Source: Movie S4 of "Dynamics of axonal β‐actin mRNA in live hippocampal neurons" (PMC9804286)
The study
The authors culture hippocampal neurons from 1-day-old MCP × MBS mouse pups (8–14 days in vitro) and track single β-actin mRNA particles in living axons and dendrites, asking how the mRNA moves and is positioned in different parts of the axon.

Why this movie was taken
It is an example of axonal β-actin mRNA near a filopodium, one of three axonal locations compared (bouton, filopodium, shaft). Endogenous β-actin mRNA carries 24 MS2 stem loops bound by MCP-GFP, up to 48 GFPs per mRNA, so one mRNA can appear as a single spot. Imaging was by HILO fluorescence microscopy with a 150× objective. Single panel, one channel; contrast appears inverted, so signal is dark on a light background. No treatment is stated. The printed clock runs 00:00 to 02:29, presumably min:s; the caption says 20 frames per second, which does not fit the clock and distinct frame count, so the true interval is unsure. No scale bar is visible; the axon and filopodium are not labelled.

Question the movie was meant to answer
How, if at all, does β-actin mRNA near an axonal filopodium move over time?

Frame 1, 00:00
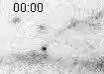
This axon carries β-actin mRNA out from the soma in protein-bound granules, where local translation can supply actin monomer far from the cell body. In other work, ZBP1 (IMP1) binds the transcript's 3′UTR zipcode and represses translation during transport (PMC3327689), while motors move the granules along microtubules between pauses. Actin-filled filopodia at nascent axon branches lack microtubules in mouse neurons (PMC8916118), which would leave an mRNA there to diffusion or actin tethering; but in growth cones β-actin mRNA can ride dynamic microtubules into filopodia (PMC6139529), so a motor step is not excluded. The movie asks whether it stays, explores a small area or travels away.

At the start, one compact MCP-GFP particle stands out sharply at the edge of a diffuse, grainy band that is probably the axon shaft; unbound MCP-GFP could account for much of that haze. Many MCP-GFPs on one transcript can make a single mRNA visible, though brightness alone cannot exclude a granule holding several. The particle's position just off the band's axis would suit a filopodial base, but no filopodium is clearly resolved here. A fainter oblique process lies beyond it, perhaps a branch or another neurite, and two weaker, blurred spots could be out-of-focus mRNAs or background. A single frame cannot tell whether the particle is anchored or caught in passing.

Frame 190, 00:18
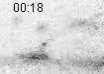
The β-actin mRNA explores the junction between shaft and side process, then moves out into the first stretch of the process. It stays near its starting position until about 00:07, lies farther back along the shaft edge by 00:09, is back at the junction by 00:12, and slips back again at 00:14. Within about a second it then shifts outward past its starting point and remains there at 00:18. Two there-and-back excursions over a few seconds fit diffusion within a small region, perhaps with brief tethering to actin; short motor steps in opposing directions remain possible.

The faint oblique process runs straight out from the particle's outer position, so it is more likely to be the filopodium, with the mRNA now in its neck, than the separate neurite I suggested earlier. The particle dims and elongates between 00:03 and 00:06 while the shaft does not, so its own motion during exposure or in depth is the likely cause. It returns to full contrast, so it has not lost its MCP-GFP. The two weaker spots stay put, so the excursions are not whole-field drift.

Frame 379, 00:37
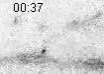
The β-actin mRNA stays in the neck of the filopodium, drops into the axon shaft, and climbs back to the junction. From its entry at 00:15 until 00:32 it never rests, yet its in-and-out shifts stop spreading after about a second. Such motion is what a mobile particle shows when it is confined, by the narrow neck or by a loose tether to actin, rather than rigidly anchored.

Between 00:32 and 00:33 it falls back, and until 00:35 it lies inside the shaft rather than on its edge. By 00:36 it is at the junction again, where it still sits at 00:37. Release followed by diffusion into the shaft and back would explain this. Actin retrograde flow alone would more likely carry it inward steadily and would not return it; a short motor step remains possible.

The particle fades toward the end of its stay in the neck but is fully compact inside the shaft at 00:33, consistent with the same mRNA changing depth rather than being lost.

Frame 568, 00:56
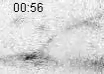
The β-actin mRNA holds almost still at the filopodial base, then leaves abruptly for the axon shaft. From 00:36 to 00:45 it only creeps toward the shaft, with frame-to-frame movement several times smaller than in the filopodial neck earlier. It is therefore probably bound to something here, with local actin a candidate, and not merely hemmed in. At about 00:45 it jumps into the shaft within a second, and it reaches its farthest point, roughly one and a half shaft widths along the axon, by 00:52. Through 00:56 it wanders around that point.

Release from a tether followed by diffusion would explain this path. A brief motor-driven step on shaft microtubules could have produced the jump, but nothing resembles a sustained run. Because the soma's direction is unknown, the movement cannot be called anterograde or retrograde.

The filopodium remains visible throughout, so its collapse did not expel the mRNA. The mRNA stays within a wider, MCP-GFP-rich stretch of shaft, possibly a varicosity that slows its escape. At 00:56 the signal is smeared, so its exact position is less certain; the faint patch in the filopodium is too weak to call a second mRNA.

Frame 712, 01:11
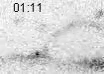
The β-actin mRNA reverses course and comes back along the axon toward the filopodium, so the departure I described was an excursion rather than an escape. Its largest step is at 00:58, within about half a second, though the signal is smeared on either side of it. The particle then edges slowly the same way, moving from the shaft's interior to the margin on the filopodium's side. By 01:11 it has recovered a little over half the distance to the base and has not re-entered the process.

A return followed by slow progress suggests that this part of the axon tends to retain the mRNA. Diffusion inside the shaft could bring it back by chance, and binding to cortical actin or another local anchor could slow it at the margin. A short motor step could also explain the first shift, but not the slow, wavering progress after it. Confinement by the shaft's shape alone remains possible.

The filopodium persists throughout, while its MCP-GFP haze varies without a trackable second particle. Nothing here shows whether the mRNA is being translated.

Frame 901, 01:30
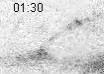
The β-actin mRNA completes its return and enters the neck of the filopodium a second time. From its place on the shaft margin at 01:11 it moves step by step to the junction by 01:16, and from 01:17 to about 01:27 it sits in the neck, close to where it began at 00:00 and less far out than on its first visit. By 01:29 it has slipped back toward the shaft edge, and it is too faint to place at 01:30. Repeated occupancy of the same small site is now seen twice in one continuous track, which supports local retention over a chance pass.

The particle is only about half as bright as before, losing contrast mostly between 01:11 and 01:14, so single moments show little more than grain and it appears only as a persistent density. The weak stationary spots have been fading since the start, so bleaching of its MCP-GFP probably contributes, and a change in depth could account for the sudden part. The axon's haze hardly dims, probably because free MCP-GFP is replenished from the rest of the axon.

The filopodium persists. A dense patch in its outer part at 01:30 is not there just before, so it is no sign of mRNA delivery.

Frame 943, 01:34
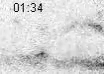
A compact β-actin mRNA reappears at the filopodial base, and it is probably the one followed until 01:29. The neck shows only a faint density at 01:32, then the spot stands sharp on the shaft edge just below it from 01:33 to 01:34. No other particle approaches. About three seconds of weak signal precede it, so the identity is likely but not proven; the mRNA was probably out of focus or moving too fast to resolve. Its return to high contrast also means that bleaching alone did not cause the earlier dimming.

The filopodium holds its shape. Its outer part divides into two arms, one continuing outward and one curving back toward the shaft. The curved arm is dim at 01:30 and 01:31 and strong by 01:34, while the other weakens, but neither moves sideways. A small change in depth or uneven MCP-GFP would do this, and no bending is seen. The outer patch of 01:30 dissolves within a fraction of a second, so it was not a trackable mRNA. Dense signal in the curved arm at 01:34 has no approach and could be pooled MCP-GFP.

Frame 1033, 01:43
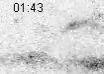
The candidate β-actin mRNA leaves the filopodial base again and moves into the adjoining wide stretch of shaft. After blurring at 01:35, a compact spot is back at the junction at 01:37. By 01:38 it lies deeper in the shaft, away from the side toward which the filopodium leans, and this is its largest shift here. From then on it barely exceeds the grain of the haze: it seems to edge farther, perhaps slips partway back at 01:41, and is farthest along the shaft at 01:43.

One quick displacement followed by slower wandering fits release from a weak tether, then diffusion within the shaft, much like the departure at 00:45. A short motor step could have started it, but no sustained run follows. Blurring at 01:35 and 01:41 leaves its identity and exact path uncertain.

The shaft narrows or leaves focus between this MCP-GFP-rich stretch and the next, so a varicosity remains a plausible trap. The filopodium persists with its shape unchanged. Its denser patch at 01:43 is elongated, without a traceable approach, so it probably reflects pooled MCP-GFP or refocusing rather than an arriving mRNA.

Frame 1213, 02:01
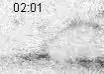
The β-actin mRNA probably makes its way back to the filopodial junction, although its track is broken. The spot in the shaft sinks into grainy MCP-GFP from 01:44, with only a brief trace on the side away from the filopodium at 01:49. From 01:53 to 01:57 a weak spot recurs on the shaft margin, where the mRNA had also been seen around 01:10. From 01:58 to 02:00 a denser spot holds at the junction, standing above the haze for about two seconds, and at 02:01 the density stretches back into the shaft. If this is the same mRNA, it has come back to the base once more, now on the shaft side rather than in the neck. The gaps leave room for a different mRNA.

The filopodium keeps its course and its two outer arms throughout. Its line to the base is weak at times and clear at others, which reflects faint signal in a thin process and not retraction. A compact spot in its outer part at 01:52 is striking but absent just before and just after, so delivery of an mRNA there remains unproven.

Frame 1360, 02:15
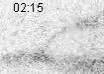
The β-actin mRNA probably leaves the filopodial junction again, and for the rest of this interval it cannot be followed. Late in 02:01 a compact spot, one of the sharpest of the past minute, lies just on the shaft side of the junction. It moves a little farther into the shaft by 02:02 and is lost in grainy MCP-GFP by 02:04. This short retreat continues the turn begun at 02:01 and fits a weak, brief hold.

The wide stretch then stays diffusely labelled through 02:15. Dense points come and go inside it, hardly stronger or longer-lived than the grain of the haze, so none can be called an mRNA. The mRNA could be out of focus, moving too fast to resolve, or gone; its fading contrast suggests that bleaching also makes it harder to see.

The filopodium outlasts this loss of a trackable mRNA. Its outer arms keep their positions, and its proximal line is weak but still present. Its outer signal remains broad and diffuse, giving no evidence that an mRNA was delivered there.

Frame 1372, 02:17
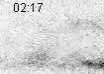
A candidate β-actin mRNA reappears briefly at the filopodial base, so the absence I noted at 02:15 does not mean this site was empty for good. A dense spot forms beside the junction early in 02:16, elongates slightly toward the shaft, then breaks into haze before 02:17. Its life of under a second by the clock fits an mRNA passing through focus or slowing briefly, but clumped MCP-GFP haze could look the same, and its identity with the first particle cannot be established.

The next stretch of shaft, on the side toward which the filopodium leans, becomes denser at 02:16. Several mRNAs gathering there would be one reading, but the signal only returns to its usual level after a short dip, and no particle is seen arriving, so refocusing or pooled MCP-GFP is more likely.

The axon is already starting to leave focus by 02:17. The filopodium's outer part and then its proximal line weaken, and the stretch at its base dims with them. That is enough to explain why the spot disappears, and it says nothing about retraction.

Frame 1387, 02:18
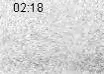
The axon and its filopodium fade together by the end of 02:18, so this is almost certainly a loss of focus and says nothing about whether β-actin mRNA has left. Bleaching, mRNA decay or release from a tether would not blur the whole shaft and the side process at once within about a second.

Before that, the next stretch of shaft stays rich in MCP-GFP through 02:17 and into 02:18. Its densest part shifts and breaks up from moment to moment, and no compact particle can be followed moving in or out. This fits pooled MCP-GFP in a varicosity drifting through focus better than the gathering of several mRNAs I considered at 02:17, though mRNAs hidden in that signal cannot be excluded. The wide stretch at the filopodial base holds only grainy haze, so the brief spot at 02:16 gains no support as a retained mRNA. The filopodium's outer part weakens before the shaft does, and retraction cannot be judged while it is blurred.

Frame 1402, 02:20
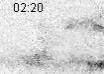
The axon and filopodium come back into view with their earlier layout, which confirms that the fade at 02:18 was a loss of focus and not bleaching, decay or retraction. The shaft re-emerges first during 02:19, and the filopodium's outer part follows, clearly arched by 02:20. The outer part was also the first to fade, as expected if this thin process holds less MCP-GFP than the shaft or lies at a slightly different height.

The wide stretch at the filopodial base regains its wedge shape but holds only grainy signal, so no β-actin mRNA is demonstrably retained there. The next stretch of shaft returns much denser, with one or two compact dark spots at 02:20. These could be mRNAs held in a varicosity, which slightly revives the gathering I doubted at 02:18, but they appear only as focus recovers and have no track. The dense patches in the outer filopodium are broad and elongated, so pooled MCP-GFP remains as likely as mRNA.

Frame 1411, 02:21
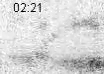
The axon keeps its MCP-GFP-rich stretch beyond the junction, but the compact spots I noted there at 02:20 do not last, so the possible gathering of β-actin mRNAs loses support again. The dense signal reaches back toward the junction, thins, then spreads back again by 02:21, while its darkest points change place each moment. Unbound MCP-GFP pooled in a varicosity, seen as focus settles, explains this better than held mRNAs, though fast-moving mRNAs could be hidden in it.

The filopodium regains a faint connection to its base late in 02:20 and keeps it, broken, at 02:21, so its missing proximal part had not retracted. A dense patch in its outer part stays in nearly the same place through 02:20, then dissolves into broad haze by 02:21. It could be an mRNA leaving focus, but it never becomes a clean, trackable particle. The base is slightly denser at 02:21, still without a compact spot, so nothing shows an mRNA returning there.

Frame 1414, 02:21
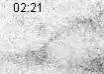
The filopodium is continuous with the axon again: within the same clock second, its proximal part becomes an unbroken line from the wedge-shaped base to its forked outer part. The same line was faint a moment earlier and clear just before that. This strengthens the view that its gaps are lapses in focus or weak signal, since regrowth would be unlikely to rebuild the whole stretch so quickly.

The adjoining stretch of shaft thins, while the base changes no more than its usual moment-to-moment scatter. Free MCP-GFP therefore need not have moved from one to the other; a small shift of that stretch through focus is enough. The spread back toward the junction that I described at 02:21 was probably not lasting accumulation.

No compact β-actin mRNA stands out from the grainy signal at the base, so nothing here shows retention. A small dense point where the outer part divides could be an mRNA, but without a visible approach, overlapping MCP-GFP signal or noise is as likely.

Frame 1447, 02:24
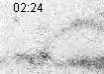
The axon passes through another brief lapse in focus, and a weak β-actin mRNA candidate follows at the filopodial base. The shaft at the base loses about half its signal late in 02:22 while the filopodium's proximal line stays visible, so the two probably lie at slightly different heights. The whole axon is back by 02:23. The wide stretch is then somewhat denser and more sharply edged than before the lapse. A small dark spot beside the junction at 02:24 lies close to where the first particle paused, but it is no stronger than the haze's own grain. It could be an mRNA or clumped MCP-GFP sharpened by refocusing, and it adds almost nothing to the case for retention.

The next stretch of shaft also shows a compact dark spot late in 02:23, but by 02:24 only broad MCP-GFP signal remains, now reaching back toward the junction. This favours a pool in a varicosity over a held mRNA. The filopodium keeps its course through the lapse, with no evidence of retraction.

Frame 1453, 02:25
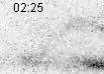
The candidate β-actin mRNA at the filopodial base is lost again within about a second, so the slight support for retention at 02:24 does not hold up. Later in 02:24 only a weaker, streaked density remains, a little farther back along the shaft; by 02:25 the wide stretch holds diffuse MCP-GFP. The mRNA could have diffused into the shaft and then blurred, but the spot may also have been clumped haze.

The filopodium forms a continuous arch from its base later in 02:24, then fades as the base blurs, which fits defocus better than retraction.

The next stretch of shaft instead grows denser away from the junction and thins near it, so this part of the axon probably lies at a different height. A compact dark spot there late in 02:24 has a counterpart at nearly the same place at 02:25. This could be a briefly held mRNA, but grainy pooled MCP-GFP remains as plausible.

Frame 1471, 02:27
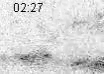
Two candidate β-actin mRNAs stand out in the wide stretch of shaft by 02:27, one beside the filopodial junction and one farther back. MCP-GFP there is only grainy through 02:25, then becomes denser and more sharply edged during 02:26, most likely as this part of the axon returns to focus. The junction spot follows a looser density at nearly the same place during 02:26, so an mRNA held at the base while out of focus is plausible, and retention regains slight support. The rear spot has no steady track: dark points there change place from moment to moment, as expected of either a mobile mRNA or clumped haze. Neither can be identified as the first particle.

The filopodium's outer part sharpens into a thin line late in 02:26, slanting toward the base, then breaks up while its proximal part stays too faint to follow. The next stretch of shaft gains a dense patch nearer the junction by 02:27, but with no visible approach, pooled MCP-GFP remains as likely as an arriving mRNA.

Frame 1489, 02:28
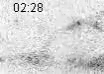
A candidate β-actin mRNA stays at the filopodial base for roughly a second before it is lost, giving retention there modest support. The junction spot loosens just after 02:27, condenses at nearly the same place late in that second, and remains dense but changing in shape into 02:28. A mobile mRNA held by a weak actin tether or by the narrow junction could behave like this, although pooled MCP-GFP could too. By the end of 02:28 the junction is only grainy, so the mRNA may have left focus or moved away. The rear candidate dissolves early, which favours clumped haze.

The filopodium becomes almost continuous with its base by 02:28, then its proximal part fades again while the arched outer part persists. A compact spot at its bend as the base spot disappears is probably not the same mRNA: the bend was already dense beforehand, and nothing is seen crossing between them. It could be a second mRNA or overlapping signal in the bend.

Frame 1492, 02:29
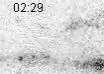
A candidate β-actin mRNA stands out at the rear of the wide stretch of shaft as the movie ends, on the side away from the filopodium. The compact spot at 02:29 has no counterpart there at 02:28 and is seen at only one moment, barely stronger than the haze can produce. An mRNA could have diffused there or come into focus, but no approach is seen, so it cannot be linked to the junction spot. A weaker spot and a short dense patch nearer the filopodium are even less certain.

The bend spot dissolves into broad, grainy signal, so a second mRNA held there loses support. The next stretch of shaft remains dense mainly away from the junction, consistent with pooled MCP-GFP.

The clearest evidence remains the track of the first mRNA up to about 01:29. It entered the filopodial neck, held at the base, moved into the shaft, came back and entered the neck a second time. That suggests local diffusion with intermittent tethering around one site; the later broken tracks are compatible with further visits to the base but do not prove them.

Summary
Neurons send β-actin mRNA into the axon, where local translation can supply actin far from the soma. In other work, ZBP1 binds it and represses translation during transport (PMC3327689), and motors carry it along microtubules. In this movie, one MCP-GFP-labelled particle, probably a single mRNA or small granule, starts at the base of a probable filopodium (00:00). It makes two short excursions along the shaft edge (00:09, 00:14), then stays in the filopodial neck from 00:15 to 00:32. It drops inside the shaft (00:33–00:35), holds almost still at the junction (00:36–00:45), jumps into the shaft and reaches its farthest point by 00:52. It comes back from 00:58, reaches the junction by 01:16, and occupies the neck a second time (01:17 to about 01:27), now about half as bright.

After a few seconds of weak signal a compact spot, probably the same mRNA, is at the base (01:33–01:37) and then in the shaft (01:38). Later the track is broken; the best candidates are at the junction at 01:58–02:02 and 02:27–02:28. The filopodium, with two outer arms, keeps its course throughout. Whole-axon fading, as at 02:18, reflects lost focus.

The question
This movie answers the question for its first 90 seconds. The β-actin mRNA near the filopodium moves locally and reversibly, never more than about one and a half shaft widths along the axon from the filopodial base, and it returns to the same site. Its motion differs by place. In the neck (00:15–00:32) it keeps moving but stops spreading after about a second, as a confined particle does. At the junction (00:36–00:45) it hardly moves, as a bound one does. In the shaft it wanders. No sustained run is visible, unlike the long straight runs of dendritic mRNAs in the study's Movie S1. I infer diffusion in a small region with intermittent tethering, though short motor steps or confinement by axon shape could produce similar paths. Unlinked spots after 01:43 leave longer retention and delivery into the outer filopodium unresolved. The clock advances one second per ten frames, half the stated rate, and there is no scale, so absolute speeds and diffusion coefficients cannot be given.

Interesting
First, the mRNA visits the filopodial neck twice (00:15–00:32 and 01:17–01:27) and is held tightly at the base in between, while the process persists. In frog retinal axons in vivo, RNA granules dock at the bases of new filopodia, where new β-actin appears (PMC5563073), and short unaligned actin filaments gather at the base of nascent branches in mouse neurons (PMC8916118), so an actin anchor is plausible. My confidence is high for the first visit, good for the second, low for the tether's nature. Co-image actin, then compare dwell times after latrunculin or with zipcode-mutant mRNA.

Second, the early mRNA stayed within one wide, MCP-GFP-rich stretch of shaft and its filopodial neck. The stretch may be a varicosity that slows escape; in the study's Movie S3 an mRNA similarly moves back and forth within a bouton. My confidence is low to moderate, because free MCP-GFP also makes a stretch look dense. A volume dye, presynaptic marker and neurons expressing MCP-GFP without MBS would separate shape, bouton identity and free-protein signal.

Third, the filopodium scarcely changes shape in two and a half minutes; moment-to-moment gaps and apparent bends come from weak signal in its line and its two fixed arms. Visits of the mRNA therefore have no visible effect on it at this timescale. My confidence is high for the stable shape. Imaging for tens of minutes, with a reporter of new β-actin synthesis, would test whether such visits precede growth or branching.

